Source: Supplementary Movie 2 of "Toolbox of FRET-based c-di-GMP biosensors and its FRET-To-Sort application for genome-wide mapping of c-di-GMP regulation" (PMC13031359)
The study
The authors build fluorescent biosensors for the bacterial second messenger c-di-GMP, use them to look for genes that affect its level in Escherichia coli, and examine how it relates to flagella and motility.

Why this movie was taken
It accompanies an antibody experiment. Wildtype E. coli were incubated for 20 min with an antibody against FliC, the main protein of the flagellar filament; a separate movie shows cells in control buffer. A 2 µl droplet was held between two coverslips 140 µm apart and filmed at its centre, away from the surfaces. Single panel, phase contrast, 10x air objective, no fluorescence shown. Acquired at 50 frames per second for 40 s (1 ms exposure); the file has 249 frames, so it appears to be subsampled, about 0.16 s per frame if evenly spaced. The printed clock, apparently min:s, runs from 00:00 to 00:39. Scale bar 70 µm.

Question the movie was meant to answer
How do the cells move, if at all, after treatment with the FliC antibody?

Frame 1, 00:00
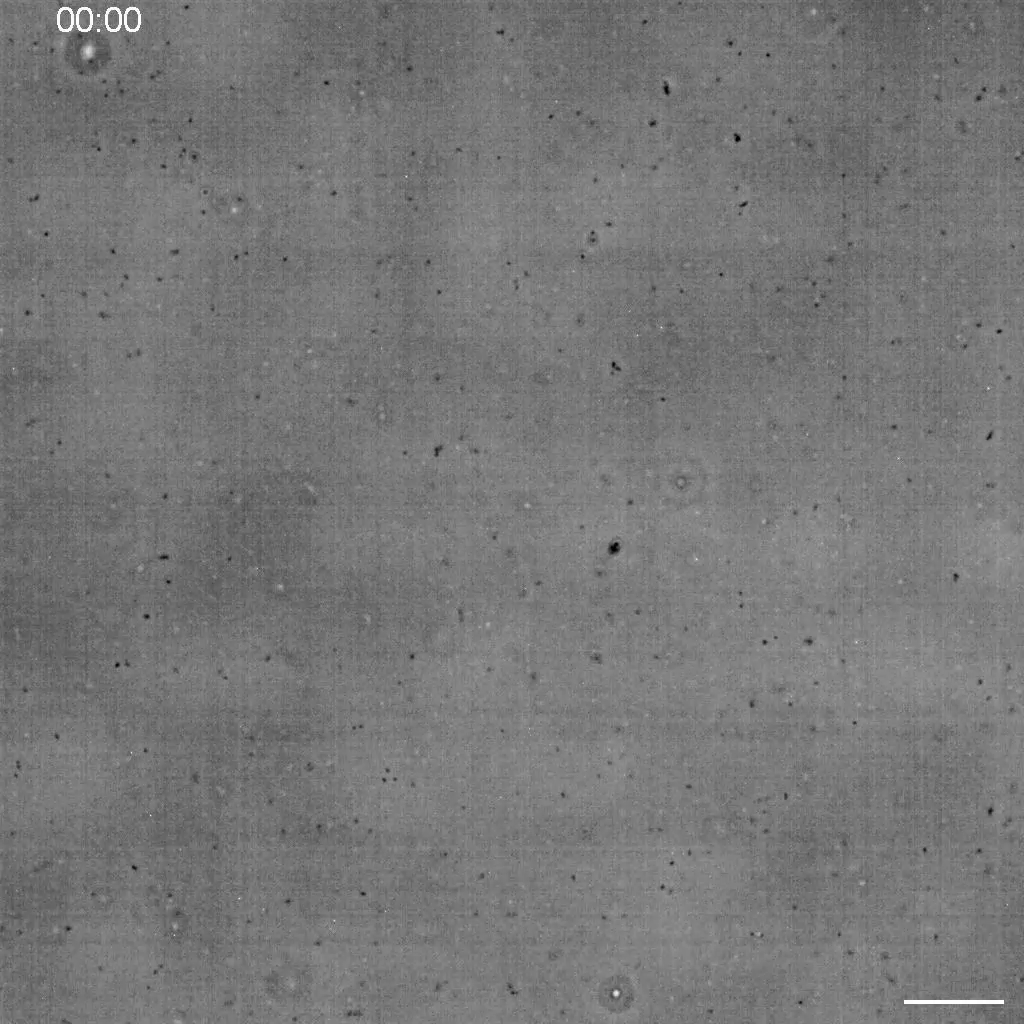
These wildtype *E. coli* normally swim with several flagella, each a long helix of FliC subunits turned through a flexible hook by a proton-driven motor in the envelope. Counterclockwise rotation gathers the filaments into a bundle that pushes the cell; when motors switch to clockwise the bundle loosens and the cell tumbles. In the paper's buffer-control movie most swimmers cover 6-19 µm each second, with a median near 11. c-di-GMP acts on this machine through YcgR, which binds the motor and slows it [PMC12713396].

The antibody attacks the filament. A bivalent antibody can link neighbouring filaments, or subunits along one, so the bundle probably jams or loses its working shape. In *Vibrio cholerae*, whole antibodies against the sugar coat of the sheathed flagellum stop motility but their monovalent Fab fragments do not, which points to crosslinking [PMC7683404].

After 20 min in antibody, cells are dispersed as many small dark bodies, with fainter or ringed ones above or below focus. Most are single, but elongated and several-lobed bodies are far commoner than among the control's cells, so some cells are probably already linked, filament to filament. The single largest dark spot is not a cluster: it sits at the same place in the control movie, so it is a speck in the light path. The filaments are too thin to see, and one frame cannot separate swimming from drift.

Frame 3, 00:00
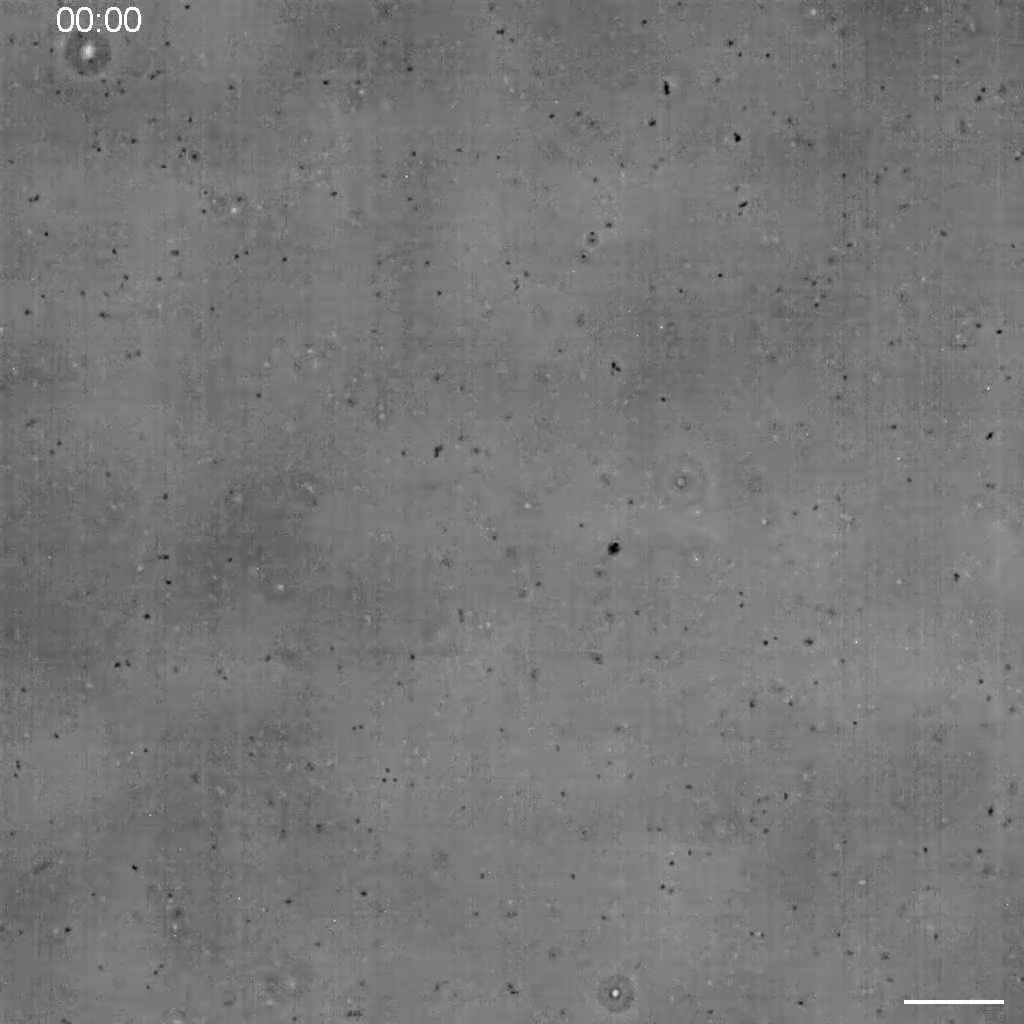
The cells show no swimming: the sharply focused ones stay within about a micrometre of where they were, typically 0.4 µm away, and close neighbours, such as a trio of cells 7-8 µm apart, keep their arrangement. About 0.3 s has passed, in which swimmers in the buffer control move roughly 1-6 µm, with a median of 3.5. Diffusion alone would shift a bacterium this size by somewhat under a micrometre, so Brownian motion is enough to explain what little displacement there is.

Ordinary tumbling is an unlikely cause, because tumbles typically last only a tenth of a second or so and cells do not tumble in unison. The simplest reading is that antibody-bound filaments no longer generate thrust. Whether the motors have stalled or still turn ineffective filaments cannot be seen. Cells in control buffer do swim, so the preparation itself does not explain the arrest. Faint out-of-focus cells are harder to follow over so short a time.

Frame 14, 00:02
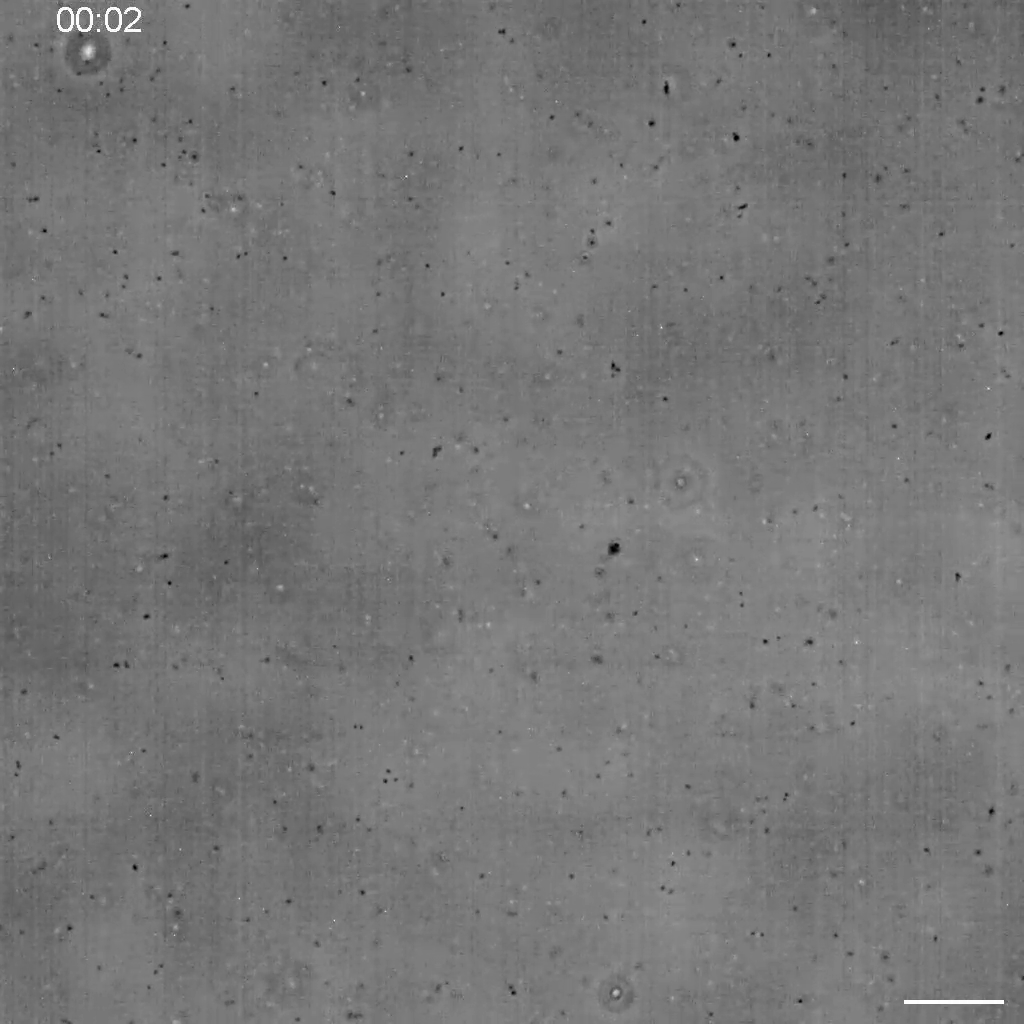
The cells still make no net progress, and this longer interval strengthens the case that their flagella produce no useful thrust. In about 1.8 s, swimmers in the buffer control move roughly 7-31 µm. Here the cells shift by about 1 µm on average and nearly all by less than 2.5 µm, in unrelated directions. A freely suspended bacterium should diffuse by about that much, so thermal motion accounts for it. A pause caused by tumbling is now very unlikely.

The independent directions also argue against bulk flow. The trio of cells shifts only slightly, too little to tell whether its members are linked. Compact bodies with several lobes shift less than single cells, as expected if they are groups of cells with more drag. No cells visibly join them. Most of the immobile cells are single, so loss of propulsion does not require agglutination: antibody crosslinking filaments on one cell would probably suffice. Motor rotation remains unresolved.

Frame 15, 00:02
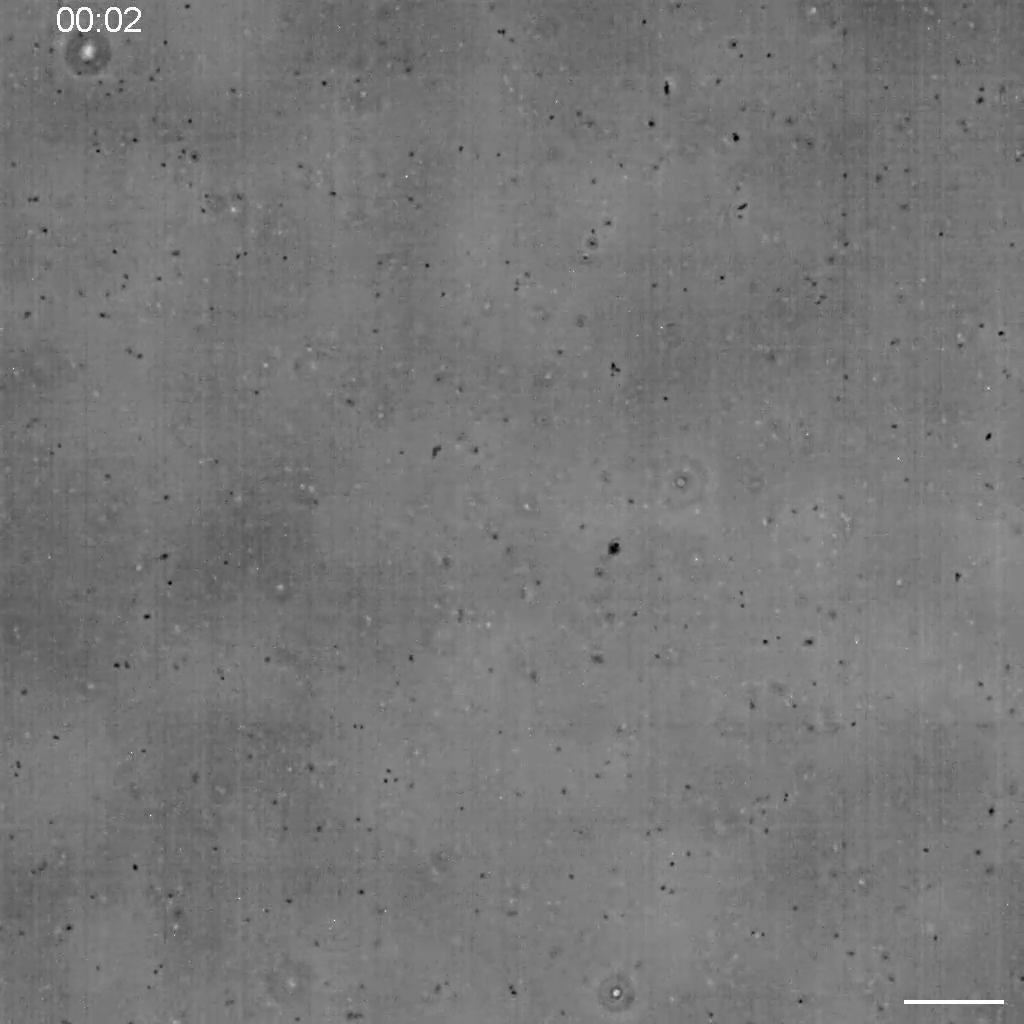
The cells again show no propulsion, though the interval is too short to test it strongly. Only one frame, about 0.16 s, has passed. The sharply focused cells stay within about a micrometre of their previous positions, typically 0.4 µm, which diffusion alone would produce. Swimmers in the buffer control move only about 1-3 µm in that time, so a slow swimmer could not be told from a drifting cell here; the steady positions matter because they repeat what the longer interval before showed.

The trio's fixed arrangement does not show that its cells are crosslinked, because diffusion could not separate them noticeably in so short a time. Jammed filaments remain the probable cause, with motor activity still unresolved.

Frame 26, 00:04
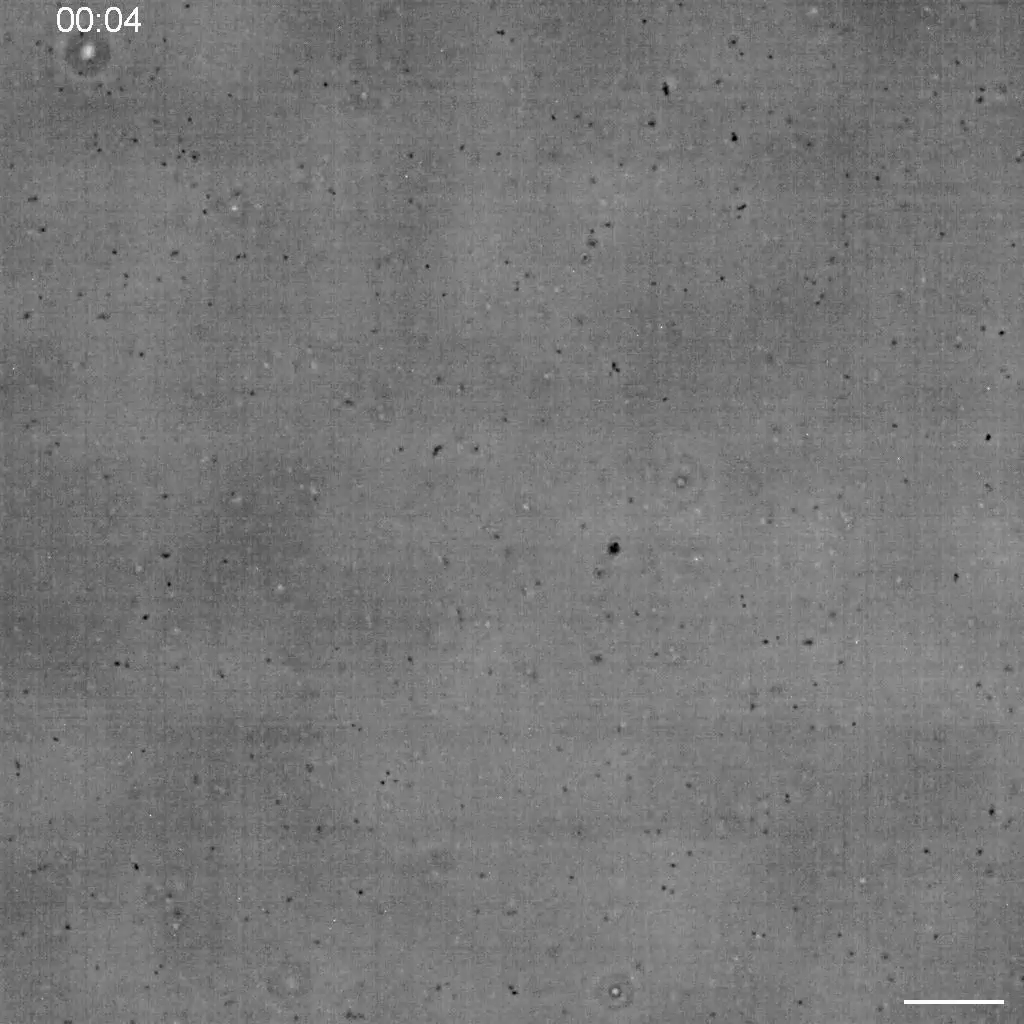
The cells continue to wander without swimming: none makes even a brief run during these roughly 1.8 s. They end about 1 µm from where they started, and nearly all within 2.5 µm, whereas they moved about 0.4 µm over the much shorter previous interval. That slow spreading is what thermal diffusion predicts, whereas swimmers in the buffer control would have moved roughly 7-31 µm.

In the trio, one cell has begun to move away from its two neighbours, from about 7.5 to 9 µm from the nearer-placed one, while those two keep their distance. That favours separate suspension of the wandering cell over rigid crosslinking, though loose tethering through filaments remains possible. Compact several-lobed bodies stay almost in place and gain no visible members.

If the motors still turn, jammed filaments could make a cell body wobble or counter-rotate without carrying it forward, but single cells are too small here to show that.

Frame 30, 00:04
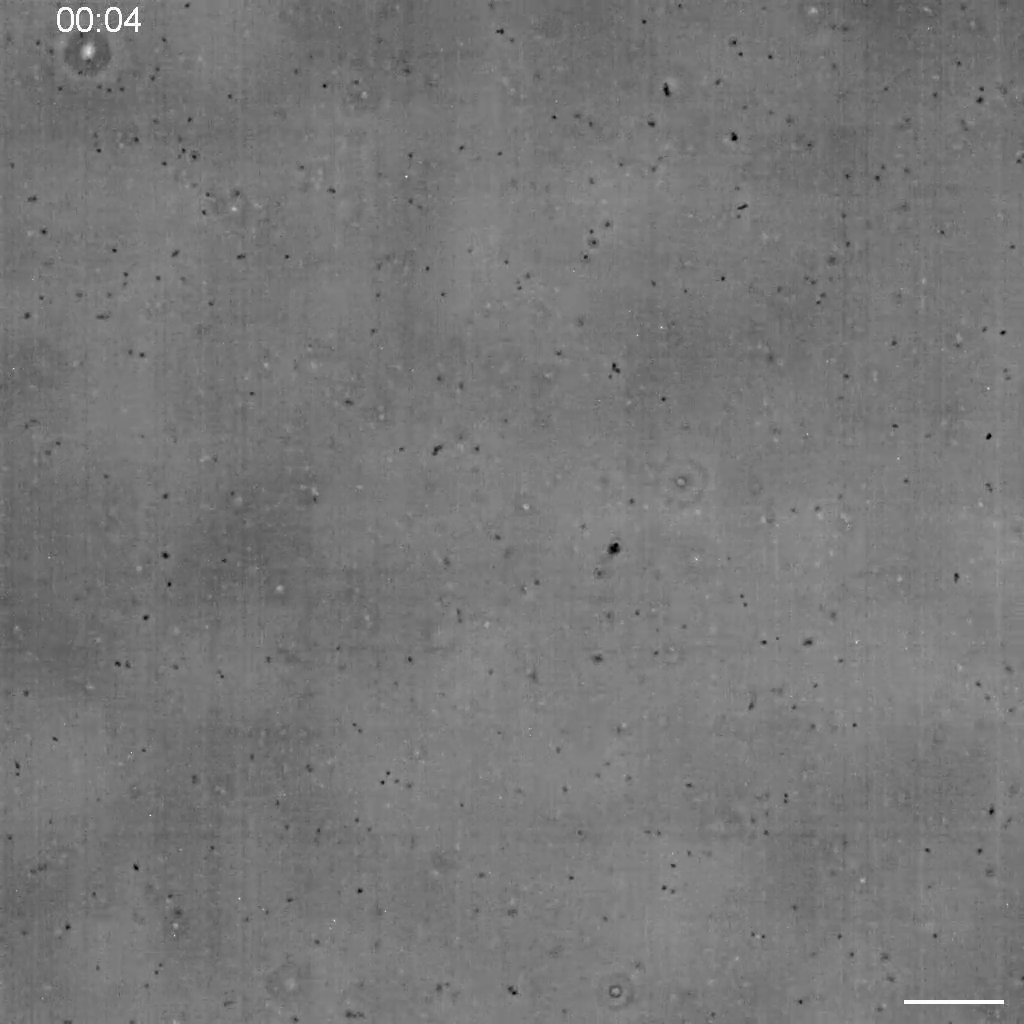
The cells remain without propulsion: over roughly 0.6 s, none takes a directed path. Swimmers in the buffer control move about 3-12 µm in that time, whereas the sharply focused cells end about 0.6 µm from where they began, and nearly all within 1.5 µm. Diffusion predicts just under 1 µm, so thermal motion is still sufficient. The displacements stay small throughout, which also makes a short run that reverses and returns unlikely.

One body that had lain side-on looks rounder, as if its long axis is turning toward the viewer. Rotational diffusion could start such a turn, as could residual motor torque, but so small a change at this resolution does not separate them. The filaments therefore still appear unable to generate thrust, with motor activity unknown.

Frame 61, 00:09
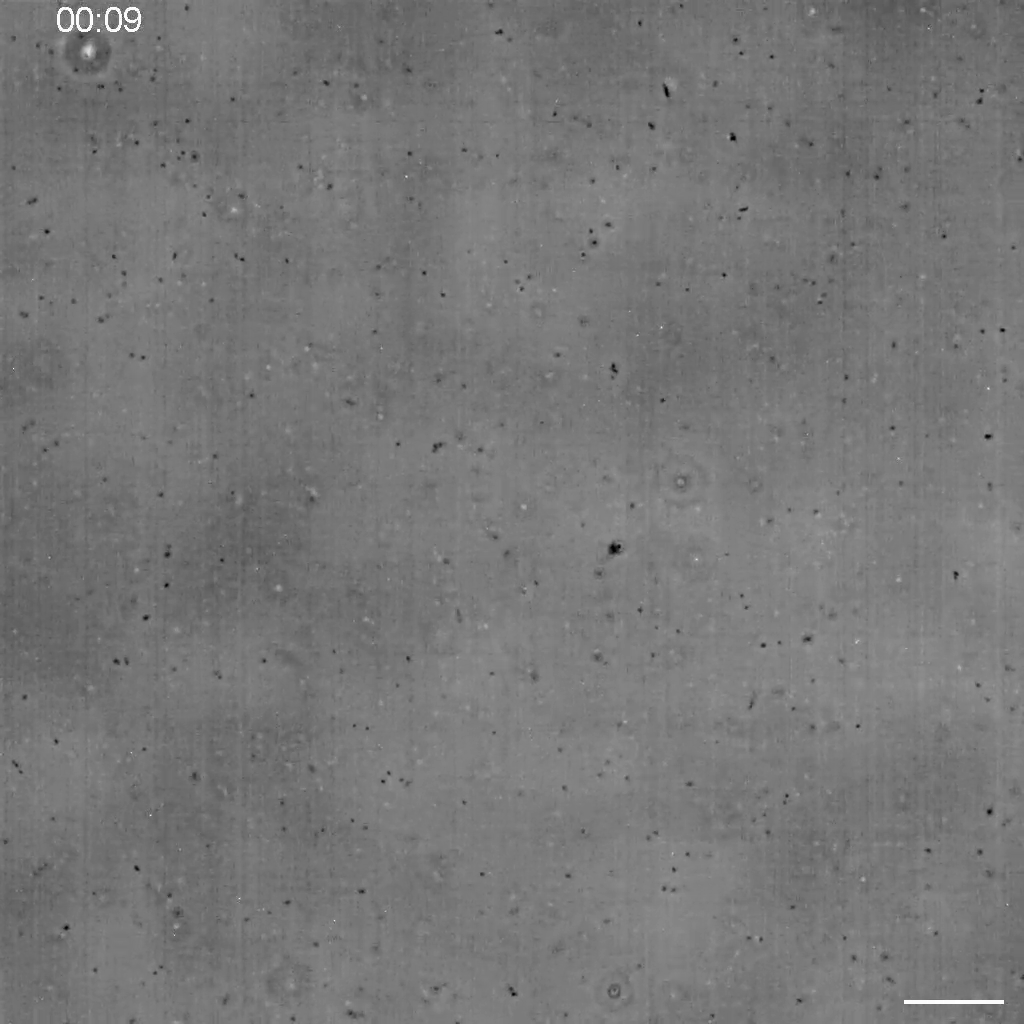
The cells still show only passive wandering, and this longer interval tests that best so far. In roughly 5 s swimmers in the buffer control move about 15-76 µm net, yet here cells end a median of 1.6 µm from their starting points and nearly all within 4 µm, without a sudden run on the way. The time available grew about eightfold over the previous interval but displacement only about two-and-a-half-fold, near the square-root growth expected of thermal motion.

One compact dark body opens within about 2 s into two parts, which by the end lie nearly 6 µm apart. That is wide for the halves of a dividing *E. coli*, so it is more likely two or three cells attached to each other, tilting from end-on toward side-on; a second cell drifting into focus would look similar.

The trio changes: one member drifts to about 13 µm from its neighbour, while a fainter, out-of-focus cell closes on it from about 10 to 5 µm. Those cells move independently, so no rigid link holds the group. The filaments show no recovery of thrust, while motor rotation remains unresolved.

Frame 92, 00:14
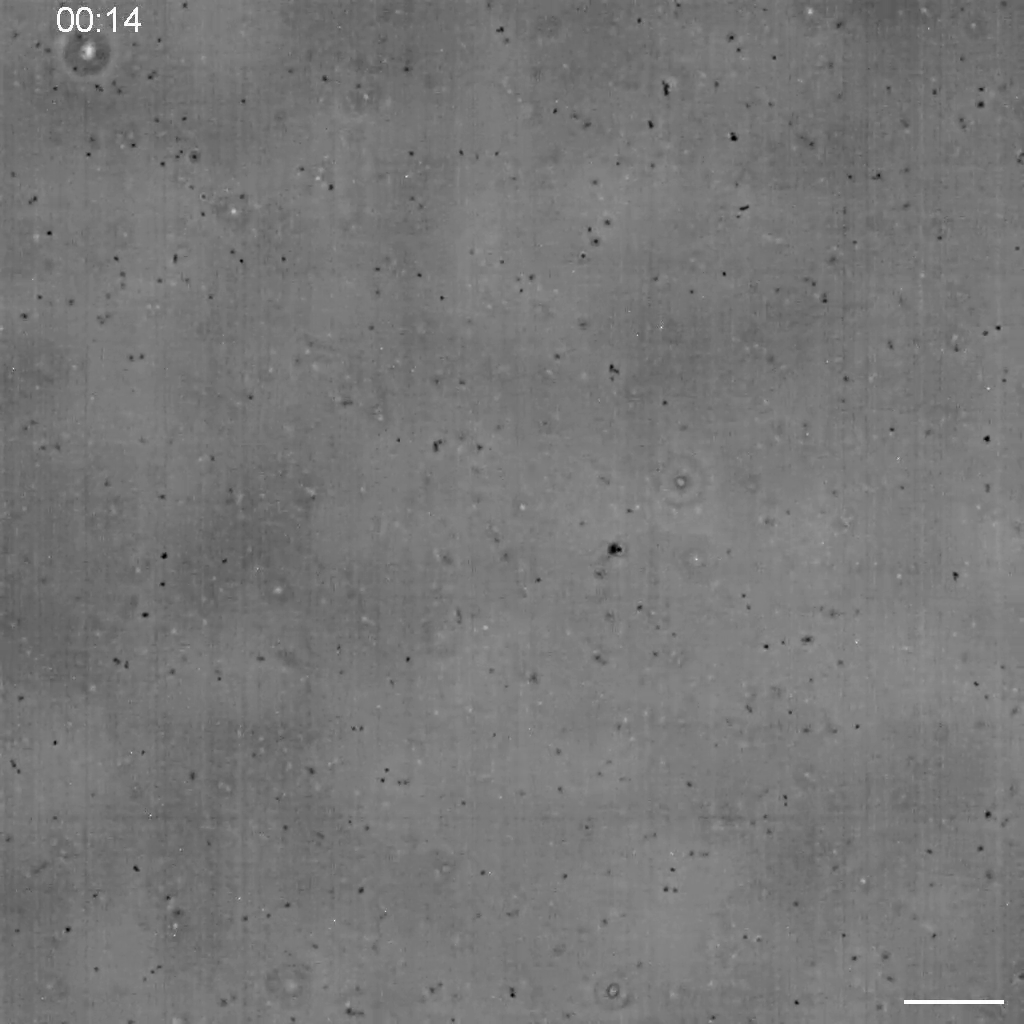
The cells still gain no useful thrust from their flagella. Over another 5 s they end a median of 1.7 µm from their starting points and nearly all within 4 µm, with no run on the way, where swimmers in the buffer control move about 15-76 µm. That matches the previous interval of the same length, so motility is neither recovering nor visibly declining further. Antibody that stays bound and keeps the filaments jammed probably explains this.

The body of two attached parts swings back and forth, the parts up to about 6 µm apart, and then, late in the interval, folds up within about half a second into a single compact spot. Attached cells turning end-on would look like this, and one part leaving focus is an alternative, but it is fast for so long an object: thermal turning alone should be slower unless the parts are joined loosely or some motor torque remains.

The cell that left the trio keeps its new place about 12 µm away, with the fainter cell close beside it. The compact several-lobed bodies stay put without obvious recruits. Whether the motors are stalled remains unresolved.

